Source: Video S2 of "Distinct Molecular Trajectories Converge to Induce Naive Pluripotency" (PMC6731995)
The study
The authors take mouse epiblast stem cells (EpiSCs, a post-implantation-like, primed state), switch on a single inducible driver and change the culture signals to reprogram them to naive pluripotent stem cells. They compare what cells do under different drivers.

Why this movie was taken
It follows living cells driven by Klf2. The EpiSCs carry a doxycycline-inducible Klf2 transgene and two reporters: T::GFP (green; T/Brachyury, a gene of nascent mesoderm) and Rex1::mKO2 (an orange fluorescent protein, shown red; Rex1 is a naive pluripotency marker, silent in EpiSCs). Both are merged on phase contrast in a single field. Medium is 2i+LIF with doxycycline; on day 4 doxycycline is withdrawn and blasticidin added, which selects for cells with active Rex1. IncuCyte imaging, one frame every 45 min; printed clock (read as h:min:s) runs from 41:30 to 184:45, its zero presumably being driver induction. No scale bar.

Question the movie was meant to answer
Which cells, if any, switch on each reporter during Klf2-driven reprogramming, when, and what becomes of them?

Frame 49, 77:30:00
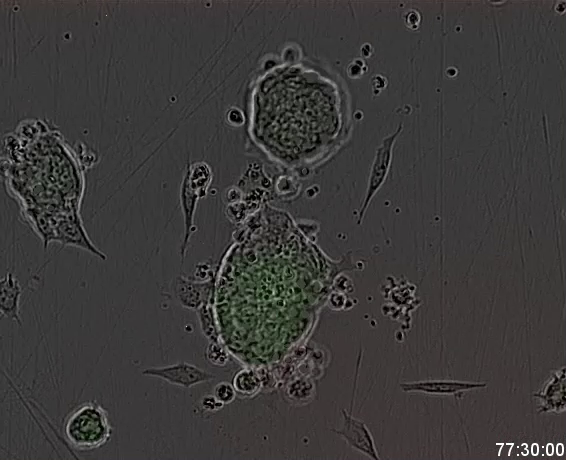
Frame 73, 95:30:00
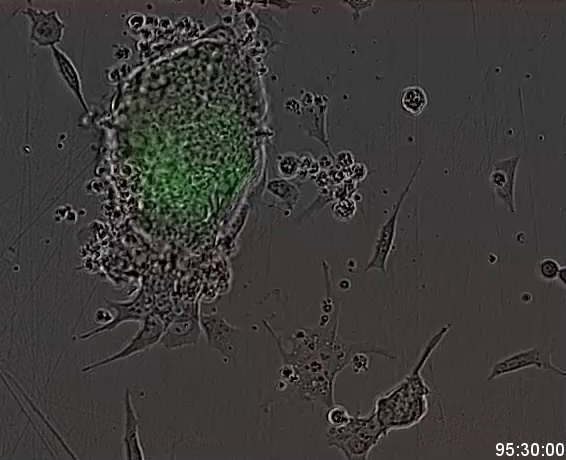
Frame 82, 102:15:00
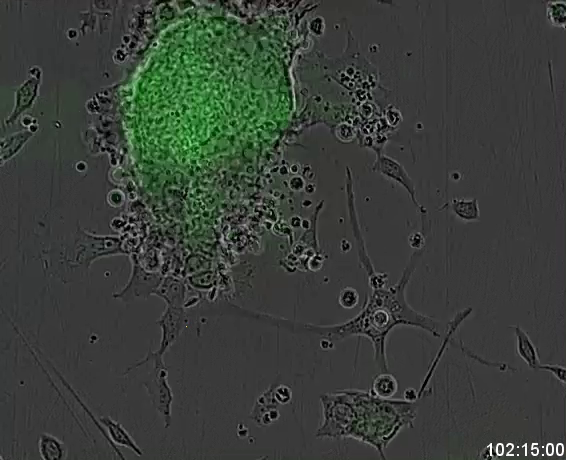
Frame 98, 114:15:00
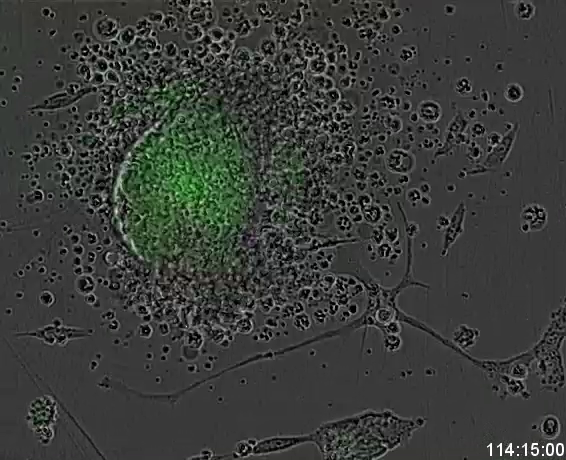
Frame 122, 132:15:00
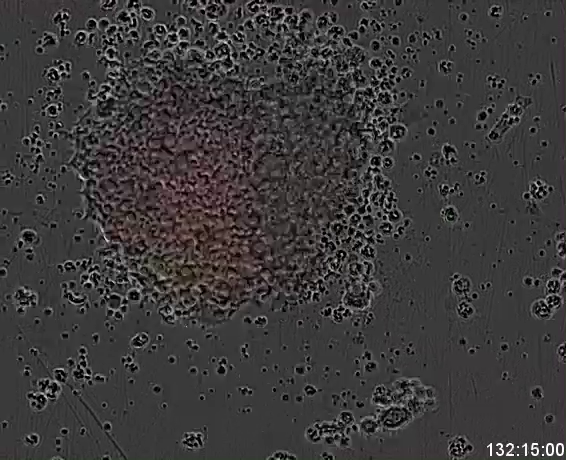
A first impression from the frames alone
Strong T expression occurs in the most compact cells, not in migratory mesenchymal ones. Seen: the highest T::GFP is in smooth, tightly packed domes, whereas scattered spindle and flattened cells are T-negative. Established: T in nascent mesoderm normally accompanies epithelial-mesenchymal transition and dispersal. Inference: this T-positive state may be uncoupled from EMT, perhaps driven by GSK3 inhibition while Klf2/LIF sustain E-cadherin, and so be a reprogramming intermediate rather than true mesoderm. Thickness inflates the contrast, but a thick neighbouring dome that is T-dim argues against that alone.

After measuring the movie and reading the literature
T-bright colonies; scattered cells were T-positive earlier
In this movie the mesoderm reporter looks strong only in rounded colonies, but in the paper's own 48-hour staining of the same cell line about 31 of 41 scattered cells are clearly positive too (my count, one field), so the movie does not show that this gene has been separated from cell dispersal.

What is missing comes first. Nothing here stains T in scattered cells at 70-122 h, the period of the claim, and no marker of EMT was measured. Separation of T from EMT is therefore untested.

Seen: in frames 40-79 large colonies carry a median green excess of 3-4 units, while only 3 of 60 elongated isolated detections exceed 1 unit. The picture described by the first reader is there.

It does not follow that migratory-looking cells lack T. In the same double-reporter line at 48 h, about 31 of 41 cells outside clusters are clearly GFP-positive by my eye count in one field, about ten of them plainly elongated, and the T stain broadly agrees (Fig S3C). In the original line 60.3% of cells are T-positive in a dispersed field (Fig 3B). In the movie at about this time (frames 1-10, 41-48 h) only 15 of 53 isolated detections, 3 of 19 elongated, pass 1 unit. Exposures differ, so this suggests, but does not prove, that the movie under-reports thin cells.

Two effects fit. One colony rounding up over frames 9-19 doubled its mean green with total near 30k, though its later totals wander from 17k to 43k and a second colony lost total as it spread. At frames 79-81 one acquisition or display change raised total green more than fourfold, and one flat island went from background in 4 of 4 frames to about 10 units in 5 of 5. The brightest frames all follow this step; its cause is unknown.

One count goes against a pure artefact. After the step 16 of 21 elongated detections are still low. Real late loss of T outside colonies is thus plausible. Nor is thickness everything: in one pair of smooth domes the central one is brighter in 8 of 10 frames, up to about fourfold, with two to three times the area. Compactness alone does not predict T.

The mechanism is not supported. 2iLIF alone does not suffice, as iEsrrb and iPStat3 cells in it do not raise T (Fig 1I). Early iKlf2 cells are enriched for motility genes.

That T+ colonies are intermediates that become Rex1+ is the paper's own statement and figure. Turner 2014 shows the usual link of Bra with EMT; gastruloids already show T with E-cadherin in compact islands. What is left is an untested possibility of late restriction to colonies. The other two movies lack T::GFP.

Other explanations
(a) T uncoupled from EMT in compact cells, as the first reader wrote: about 7%. For: a smooth T-bright dome later turns Rex1+. Against: T-positive elongated single cells in the same line at 48 h; early iKlf2 cells are enriched for motility genes. Untested: EMT state of any T+ cell.

(b) GSK3 inhibition alone drives T: about 5%. Against: iEsrrb and iPStat3 cells in the same 2iLIF do not raise T (Fig 1I). A permissive role is untested.

(c) Real late restriction: T is widespread early, then falls or T+ cells are lost outside colonies: about 45% as a component alongside the best explanation, raised because 16 of 21 elongated detections stay low after the step. For: isolated detections above 1 fall from 15/53 (frames 1-10) to 4/68 (1 unit threshold: 3 of 68 in frames 60-79, 3 of 48 in frames 40-59). Against: cells may be feeders of the trend by flattening, and the floor is strongest in those frames.

(d) Thickness alone: about 5%. Against: the dome pair at up to fourfold with a two- to threefold area difference.

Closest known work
Nearest: PMC6731995 (the source, opened): T+ colonies becoming Rex1+ colonies is already stated and shown; its fixed cells at 48 h show T in scattered cells as well. Left as new: only the unproven late restriction of T to colonies.

PMC4171571 (Turner 2014, opened): Bra::GFP mouse ES cells in activin/CHIR; Bra at the edges of loosening colonies and in motile cells, tight balls keeping Nanog/Oct4/Sox2. Same reporter gene and GSK3 inhibitor, opposite direction (leaving naive pluripotency) and opposite location.

PMC9033300 (gastruloids, opened): E-cad+/T-Bra+ cells in islands at 72 h, T-Bra+ cells at the periphery; T with E-cadherin in a compact aggregate is therefore known elsewhere. Different system, no reprogramming.

PMC12135381 (Sox2 loss and T; abstract opening only): not opened.

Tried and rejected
Colony tracking: central track merges with neighbours, so only frames 9-19 of the top colony were used for geometry; later totals are noisy (17-43k). Green by size and shape with regional and ring background. Small-object averages in a check included debris and objects beside colonies; the stricter count replaced them. Pixel values: 63-70% exact zeros in three of four frames, 48% in frame 45, consistent with coarse or clipped colour but not proof of clipping. Video S1 dispersal counts not used, as the field fills and has no reporter. Dropped: calling the whole finding an artefact, because 16 of 21 elongated detections remain low after the display step. S3C counts are by eye, one field, uncalibrated.

